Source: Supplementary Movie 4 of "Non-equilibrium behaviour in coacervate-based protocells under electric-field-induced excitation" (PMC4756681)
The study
The authors make cell-free, membrane-free model protocells (coacervate droplets) from positively charged poly-L-lysine (PLL) and negatively charged 21-nucleotide single-stranded DNA (ss-oligo), hold them in a microfluidic channel, apply electric fields of different strengths, and film the droplets. There are no living cells.

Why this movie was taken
It is one of a series at increasing field strength; this one is at 50 V/cm. PLL carries FITC (green) and the DNA carries Cy5 (red); where both are present the overlay looks yellow to orange. The fluorescence is merged with a grey optical image. Single panel: the channel (80 µm wide, 25 µm deep) runs vertically between its two walls, and the field is applied along it; polarity is not marked in the frames. Confocal video, 69 frames of 512 x 512 pixels, about 1 s apart; the stated recording time is 65 s, played at 5 times real speed. No clock is printed, and the moment of field switch-on is not stated. Scale bar 50 µm.

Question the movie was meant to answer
What, if anything, happens to the position, number, size, shape and interior of the droplets at this field strength?

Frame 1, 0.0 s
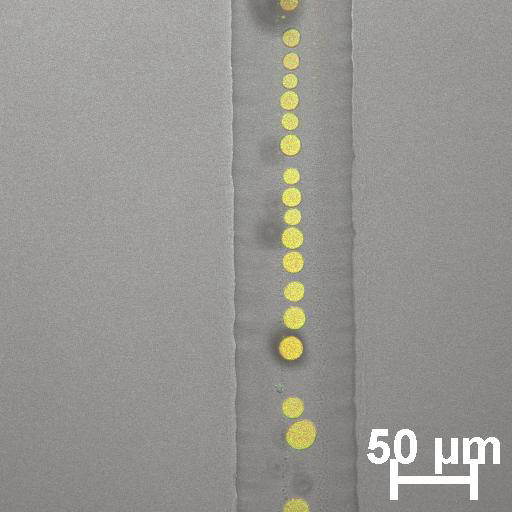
The droplets are complex coacervates: positively charged PLL and negatively charged 21-nucleotide DNA bind one another, release their small counterions and separate from water as a dense, polymer-rich liquid. No membrane encloses them. Interfacial tension keeps them round, and in very similar droplets of PLL with 22-nucleotide DNA, photobleaching shows that the DNA diffuses within the liquid (PMC8905490); droplets that touch can fuse. The 50 V/cm field will pull PLL and DNA in opposite directions, while any net surface charge, plus electroosmotic flow along the channel walls, could move whole droplets. The experiment therefore asks whether ion pairing and surface tension hold the liquid together, or whether the field moves, deforms, merges or internally reorganises it.

At this moment the droplets look like intact, single-phase liquid. About eighteen, roughly 10 to 20 µm across, sit in a file along the channel midline, many nearly touching but still separate. FITC-PLL and Cy5-DNA overlap throughout each one, with no visible vacuoles and only a small fixed offset between the two channels. These droplets are not untouched: nearly the same arrangement closes the series' 40 V/cm recording, where the largest, slightly oval droplet had already formed by fusion and kept that shape, so it is not visibly relaxing now. Dark blurred shadows are probably droplets at other depths. Nothing here shows a field response, and one frame cannot reveal whether the field is on.

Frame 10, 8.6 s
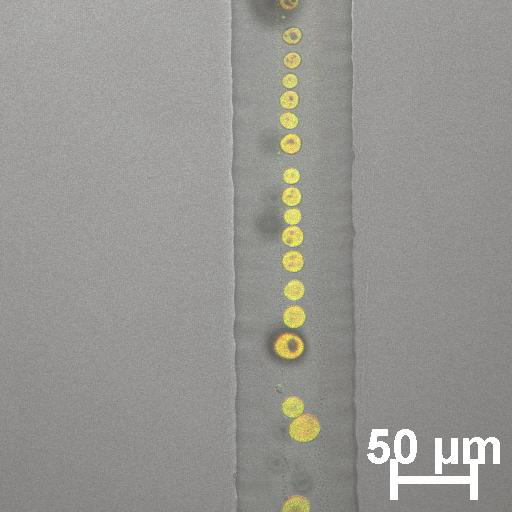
The field is now acting: PLL and DNA are being pulled apart within each droplet, and polymer-poor vacuoles have opened inside the dense liquid. Droplets stay uniform until 3.8 s. At 4.8 s the Cy5-DNA signal shifts relative to FITC-PLL toward one end of the channel in nearly all of them, including several that barely move. The small fixed offset between the channels is steady before this, so the step reports a real redistribution and places switch-on between 3.8 and 4.8 s. DNA should migrate to the anode, so the DNA-rich rims probably face it. Many droplets are mottled by 5.7 s. Disrupted ion pairing may draw in water and small ions so that dilute liquid nucleates inside; heating could add to this but would not polarise the polymers.

The vacuoles coarsen within seconds. In the dark-haloed droplet, small cavities give way to one about 7 µm wide, probably by merging, while the droplet widens by about 3 µm, consistent with fluid uptake. The largest droplet shows a vacuole at 7.6 s that is gone at 8.6 s, either expelled or out of the focal plane. It also starts drifting at 4.8 s, shifting about 4–5 µm toward the DNA-rich end to touch its smaller neighbour without fusing. Elsewhere the file barely moves and the droplet number holds, so the interior is responding far more than position.

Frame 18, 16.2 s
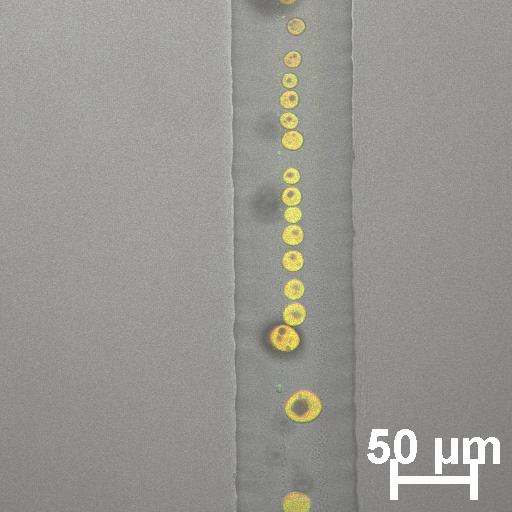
The coacervates are now cycling: vacuoles grow, disappear and re-form while the PLL/DNA liquid stays fluid enough to fuse. The two touching droplets share one pear-shaped outline at 9.6 s, are oval by 11.5 s and later nearly round but slightly flattened along the channel, as surface tension pulls the merged liquid together within a few seconds. Its final size roughly matches the summed volumes, so fusion explains the growth. Inside it, a small vacuole visible by 12.4 s swells to about 11 µm by 16.2 s.

The dark-haloed droplet loses its large vacuole between 8.6 and 9.6 s, keeps only faint cavities at 10.5 s, looks uniform from 11.5 to 12.4 s, then opens several new ones. Other droplets also lose large vacuoles, which favours expulsion to the outside, although no rupture is caught and focus could contribute. Re-formation suggests that the driving disturbance persists, and the DNA still lies offset from PLL toward the same end, as expected if the field is still on. Many smaller droplets instead keep vacuoles, several coarsening from multiple cavities towards one. Most hold position, but a few creep several micrometres along the channel, and the dark-haloed droplet reaches its neighbour without fusing.

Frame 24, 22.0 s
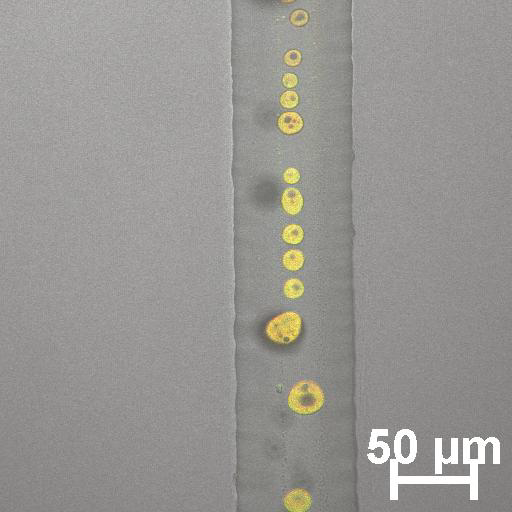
The field-stressed liquid is now coarsening in number as well as inside, with three neighbouring pairs fusing within about three seconds. An upper pair becomes one pear shape at 19.1 s and is almost round a second later. The dark-haloed droplet, touching its neighbour since 16.2 s, forms a dumbbell only at 20.1 s, and a third pair shares an oval outline by 22.0 s. The delay after contact suggests that draining the thin water film limits fusion. Unequal drift brings the first two pairs together: both partners creep the same way or the leading one barely moves, while the larger, trailing one catches up. None of the partners visibly moves backward to meet the other, so attraction between field-induced dipoles is not needed, though it could help at contact.

Expulsion of vacuoles gains support. The largest droplet's big cavity sits against one distorted rim at 17.2 s and is gone at 18.2 s, then new cavities open and coarsen by 21.0 s. The dark-haloed droplet clears its cavities and narrows by about 2 µm before fusing. Some smaller droplets now also lose vacuoles. The largest and topmost droplets creep about 5 µm toward the end their Cy5-rich rims face, probably the anode, perhaps by net negative charge or electroosmosis, while most barely move.

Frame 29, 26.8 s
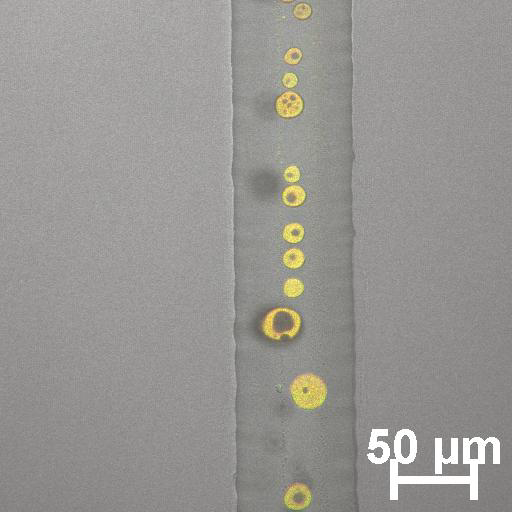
The droplets keep cycling through vacuole nucleation, merging and loss, and the largest ones swing most. In the dark-haloed droplet, now fused with its neighbour, scattered small cavities merge into a vacuole about 13 µm wide within four seconds, leaving a shell of PLL/DNA liquid. A notch in its lower rim looks like a smaller cavity opening to the outside, the most direct sign of expulsion so far.

The largest droplet's vacuole swells to about 16 µm by 25.8 s, then vanishes within a second, leaving mixed polymer and a tiny cavity. With no membrane, the thinned shell could rupture and reseal by surface tension. Yet its diameter hardly shrinks, so flattening or movement of the vacuole out of focus remains possible.

Another upper pair fuses at 24.9 s and is nearly round by 26.8 s. Its inherited cavities largely clear before several new ones open, suggesting the driving force persists. A smaller droplet instead stays vacuole-free from 22.9 s, so smaller droplets may discharge water more easily.

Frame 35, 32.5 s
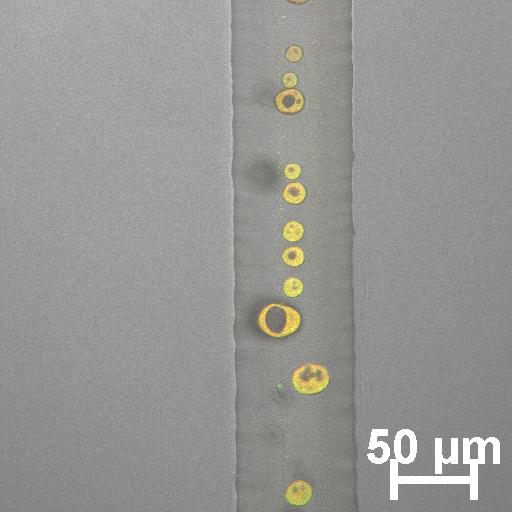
Each coacervate now appears to run its own fill-and-empty cycle. The dark-haloed droplet loses its large vacuole by 27.7 s, shortens from about 22 to 20 µm along the channel and shows a dented upper rim, which strengthens the case for expulsion. New cavities open by 28.7 s and merge into one about 14 by 16 µm by 32.5 s. The largest droplet, emptied at 26.8 s, contracts by another micrometre within a second, back to about its vacuole-free size, so its contents probably did leave. It peaks again with its vacuole against the rim at 30.6 s and empties by 31.5 s. Roughly five-second cycles out of phase suggest steady forcing with local rupture thresholds, rather than synchronous pulses.

The largest droplet goes from round to about 24 by 20 µm, wider across the channel, and stays oval after emptying, so its vacuole alone does not explain the shape. Electrical stress or electrically driven flow is probably flattening it. It also creeps about 8 µm in its earlier direction, and the topmost droplet, moving the same way, leaves the field of view.

The small droplet that had stayed vacuole-free regains tiny cavities, while a neighbour keeps one vacuole throughout, weakening my idea that small droplets discharge more easily.

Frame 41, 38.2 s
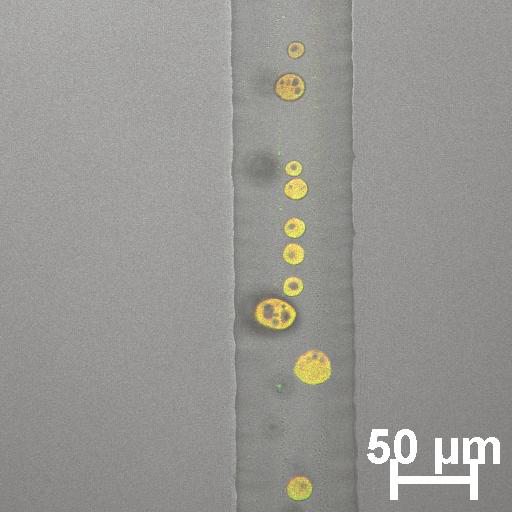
The droplets keep filling and emptying, and the largest now completes a full cycle. Its scattered cavities merge by 34.4 s into one vacuole that fills most of the droplet by 36.3 s. A second later the whole section is mixed PLL/DNA liquid, and small cavities are back at its upper end by 38.2 s. Slow filling and abrupt loss fit rupture of a thinned shell; a small nick in the trailing rim at 37.2 s may be the closing opening, but no open cavity is caught. The droplet rounds up as it fills, from a length-to-width ratio of about 0.8 to 0.93, and is still nearly round just after emptying, so a large vacuole masks the flattening I attributed to the field.

The dark-haloed droplet empties by 33.5 s, with a dented upper rim and then specks just outside, probably polymer shed during expulsion. Its new cavities have not merged into one after about five seconds, so cycle length varies. Two smaller mid-file droplets lose their vacuoles by 36.3 s, showing that they cycle too.

An upper pair fuses, turning teardrop-shaped at 33.5 s, losing its vacuole, then rounding while cavities reopen. Most droplets creep 1–3 µm in the earlier direction, the largest about 7 µm.

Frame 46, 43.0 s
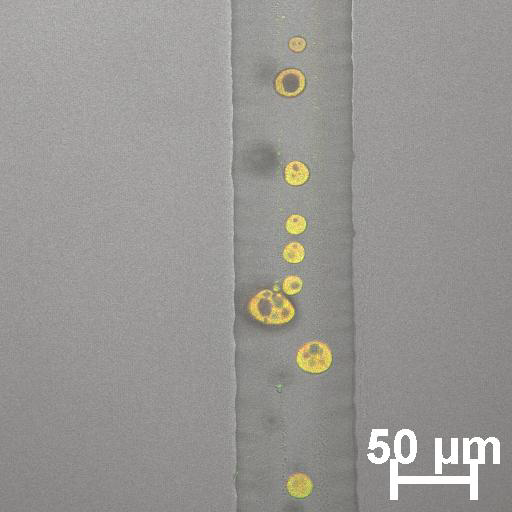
The cycles continue, but a vacuole need not fill its droplet before it is lost. In the largest droplet, cavities merge by 40.1 s into one about 8–10 µm wide against the leading rim, which disappears a second later; several cavities are back by 42.1 s. A locally thin film probably breaks there, correcting my picture of a uniformly thinned shell with a set size threshold. The dark-haloed droplet loses its main vacuole by 40.1 s, flattens, then refills and bulges. Small satellites collect beside it from 39.2 s, supporting polymer shedding, although no ejection is seen. The fused droplet near the top instead merges its cavities into a persistent 11–13 µm vacuole.

Three small droplets that each held a single vacuole lose it by about 40–41 s, so small size does not prevent emptying. One of them fuses with its larger neighbour by 42.1 s: the egg-shaped product is vacuole-free, then rounds within a second as cavities reopen. Drift continues unevenly, about 6 µm for the largest.

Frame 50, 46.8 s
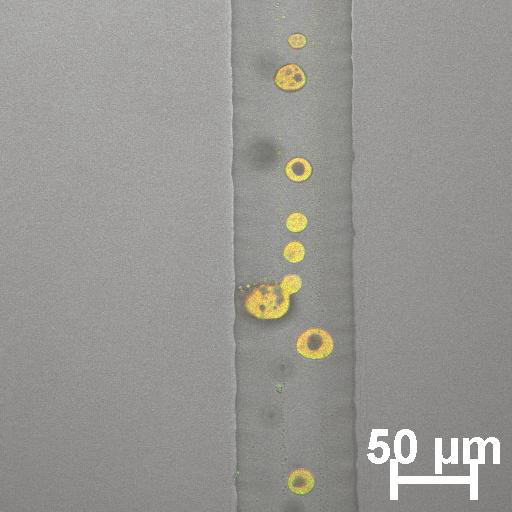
The coacervates keep cycling, and vacuole merging is now caught directly: in the largest droplet two cavities join into a dumbbell-shaped one at 44.9 s, which rounds into a single vacuole about 10 µm wide by 46.8 s. The enclosed dilute phase therefore coalesces like a liquid, driven by its own interfacial tension.

The dark-haloed droplet gathers its cavities into an 11–12 µm vacuole by 44.9 s, loses it a second later and holds only scattered small cavities. A row of specks extends along its upper side toward the channel wall, again probably shed polymer. Its small neighbour, vacuole-free since 44.0 s, joins it through a broad neck at 46.8 s; the preceding emptying may have helped break the water film between them.

The fused droplet near the top loses its large vacuole by 44.9 s and reopens small cavities, so what I called persistent was only a slower cycle. Two other droplets are filling while a mid-file one empties, so the cycles remain out of phase. The largest droplet drifts another 8 µm or so in its earlier direction.

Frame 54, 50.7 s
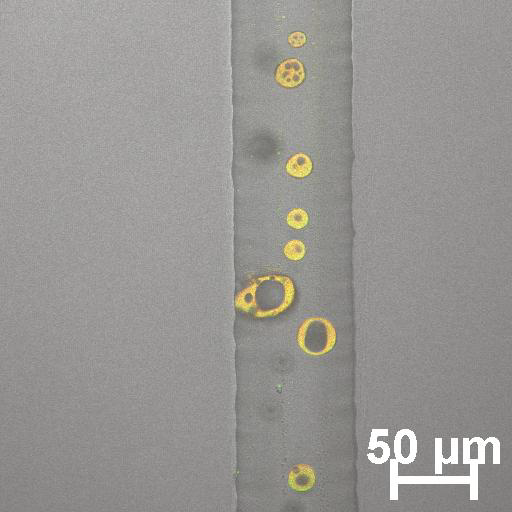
The coacervates keep filling and emptying, but the dark-haloed droplet no longer relaxes to a sphere. It absorbs its small neighbour by 47.8 s, yet becomes lemon-shaped and stretches a tip to the channel wall, probably by adhering there or being drawn by local flow. Its many cavities meanwhile merge into one vacuole roughly 20 µm wide, leaving a thin, uneven PLL/DNA shell and a separate cavity in the tip.

In the largest droplet, a pale notch at the leading rim at 47.8 s looks like a small cavity venting while the main vacuole stays. That vacuole then grows to about 14 by 20 µm, elongated along the field, as the droplet rounds up. Its shell is thinnest at the ends facing along the channel, where rupture would be easiest, consistent with local failure.

Three other droplets empty and refill within seconds, while two small mid-file ones gain vacuoles, so cycling persists out of phase.

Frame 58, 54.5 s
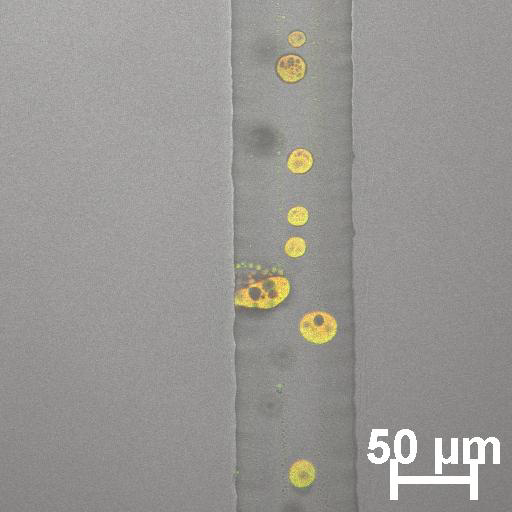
The coacervates expel their vacuoles by rupture, now seen directly. At 51.6 s the dark-haloed droplet's large vacuole is a deep cleft open to the channel through its upper rim, the side where specks had gathered. By 52.6 s the liquid has closed over it and scattered cavities are already enlarging, as expected for a membrane-free liquid that reseals by surface tension. A small notch in the lower rim at 53.5 s suggests minor venting there too. The droplet stays wide and flattened against the wall, while beads beyond its upper side sharpen into two groups: an outer row, richest in FITC-PLL near the wall, and a few beads next to the droplet that look richer in Cy5-DNA. The shed material may therefore be separating by charge, though the faint signals limit this.

The largest droplet swells to about 27 µm, loses its vacuole between 51.6 and 52.6 s and contracts to about 24 µm in that second, as expulsion predicts. It gains new cavities, then keeps one main one as it flattens to about 23 by 20 µm, so flattening after emptying recurs. Five other droplets empty between 51 and 54.5 s. Three of them clear in the same second, by 53.5 s, although earlier cycles were out of phase; with many droplets near full this may be chance. Some show new cavities within a second.

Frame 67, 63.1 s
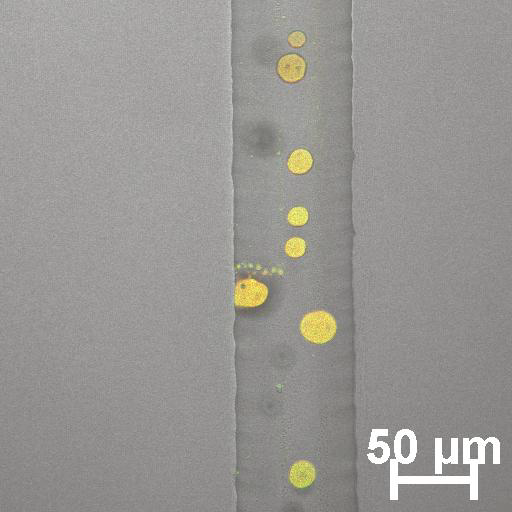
The coacervates are returning to a uniform single phase: the fill-and-empty cycle has stopped throughout the file. The polymers themselves report why. The DNA offset from PLL, present since 4.8 s, falls sharply at 55.4 s and is gone by about 57.4 s, while drift stops over the same seconds. This indicates that the field was switched off at about 55 s, after roughly 50 s, and that PLL and DNA remix across the droplets within about two seconds.

The vacuoles outlast the polarity. The dark-haloed droplet's cavities still merge into a dumbbell at 55.4 s, but only a small one remains by 57.4 s and no refilling follows. In the largest droplet, the remaining vacuole dwindles and is gone by about 60 s; smaller droplets also clear. Without forcing, PLL and DNA probably re-pair and water leaves gradually, unlike the earlier abrupt losses. A few small cavities persist, so recovery is incomplete.

The largest and several other droplets become rounder, which supports a mild flattening along the channel while the field was on. The dark-haloed droplet retracts from about 35 to 22 µm along its width, pulled in by surface tension but still pinned to the wall. Its shed beads stay behind, and merged droplets stay merged, so fusion and shedding leave lasting changes.

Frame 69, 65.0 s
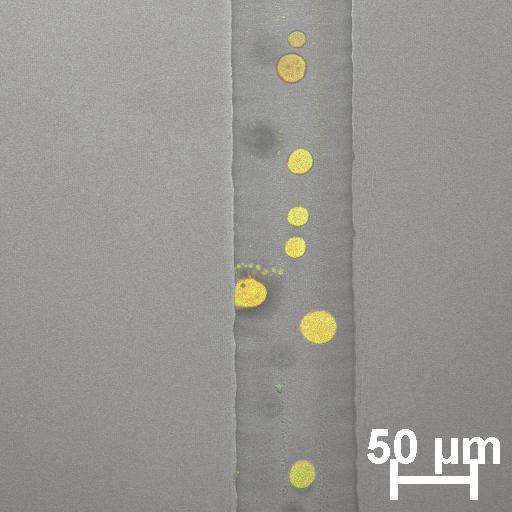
The coacervates are settling, with no sign that the fill-and-empty cycle restarts. No new cavities open, no droplets fuse, drift is undetectable and DNA is no longer offset from PLL, all consistent with the field being off. The fused droplet near the top loses most of the contrast in its last two small cavities, probably as water leaves and PLL and DNA mix back in. The dark-haloed droplet still holds one cavity about 3 µm wide, so its interior is not fully restored.

The largest droplet stays slightly wider across the channel than along it, with a ratio of about 0.93, though nothing is visibly driving it. It was flatter, about 0.8 to 0.9, when emptied under the field, so part of that shape was field-driven. Since fused droplets here rounded within seconds, contact with the floor or ceiling of the 25 µm-deep channel may hold the remainder.

The vacuoles are thus largely reversible, but the file is not: about eight droplets remain in focus of the original eighteen, because eight fusions each removed one and two droplets at the leading end drifted out of view. The wall-pinned droplet and its row of beads stay in place.

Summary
Each droplet is a membrane-free liquid in which oppositely charged PLL and DNA hold each other together and surface tension sets the shape. Droplets were uniform until 3.8 s. At 4.8 s DNA shifted relative to PLL toward one end of the channel in nearly every droplet, marking field switch-on, and by 5.7 s many held polymer-poor vacuoles, probably because the field disrupted ion pairing and dilute liquid separated inside. For about 50 s, vacuoles nucleated, merged, grew and vanished, mostly out of phase between droplets and over several seconds in the largest. The opening at 51.6 s, resealed a second later, shows that at least one vacuole was expelled by rupture. Droplets also fused, from about 9.6 to 47.8 s, as faster ones caught up with neighbours, and relaxed within seconds unless pinned to the wall. From about 55 s the DNA–PLL offset, cycling and drift all faded within about two seconds, marking switch-off, and by 65.0 s nearly all droplets were uniform again. Eight of the original eighteen droplets remained in focus, after eight fusions and two departures from view.

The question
Largely answered. Neither switch-on nor polarity is printed, but the DNA–PLL offset supplies a clock, with field-free frames before and after it, and suggests the anode lies at the end the droplets drift toward. The interior responds most: vacuoles cycle (22.0, 38.2 and 50.7 s), then largely disappear (65.0 s). Number falls and size rises mainly through fusion. Position changes unevenly along the channel: between 22.0 and 65.0 s the largest droplet moves about 44 µm, a small mid-file one about 11 µm. Shape distorts during fusion, filling and rupture; in addition, several droplets are up to about a tenth shorter along the channel while the field is on and round up afterwards, so mild field-linked flattening is present. The dark-haloed droplet stays against the wall and the largest slightly oval. Recordings of essentially the same file give context: at 10 V/cm no clear vacuoles appear, at 30 V/cm DNA and PLL separate but vacuoles are few and none of the droplets fuse, and at 40 V/cm both vacuoles and fusion occur. Because the same droplets were exposed in turn, these are not independent thresholds.

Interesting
1. Beads remain beside the wall-pinned droplet at 65.0 s. The outer row is richer in FITC-PLL near the wall, while a few beads closer to the droplet looked richer in Cy5-DNA before fading from view. Rupture may shed polymer of altered composition. Moderate confidence in the beads, low in their composition; calibrated two-channel imaging and measured polarity would test it.

2. Emptied droplets refill, some within a second, in cycles that are mostly out of phase. Steady forcing with local film rupture could work like a relaxation oscillator. DNA–PLL separation appears with or before the vacuoles and fades before the last ones clear, which fits it as their cause. Confidence is high for cycling, moderate for mechanism. Faster volumetric imaging, a tracer dye in the surrounding solution, and varied field and salt would test it; temperature measurement would check heating.

3. Late in the field period larger droplets drift faster, from about 0.3 µm/s in the smallest to 1.6 µm/s in the largest. In other coacervates electrophoretic speed rises linearly with radius because the droplets are fluid (PMC11053090). Motion toward the DNA-rich end would then mean net negative charge, but electroosmotic flow remains possible. The two biggest also move sideways toward opposite walls. Confidence is high for the motion, low for the cause. Reversing the field, adding neutral tracer beads and coating the walls would separate these.

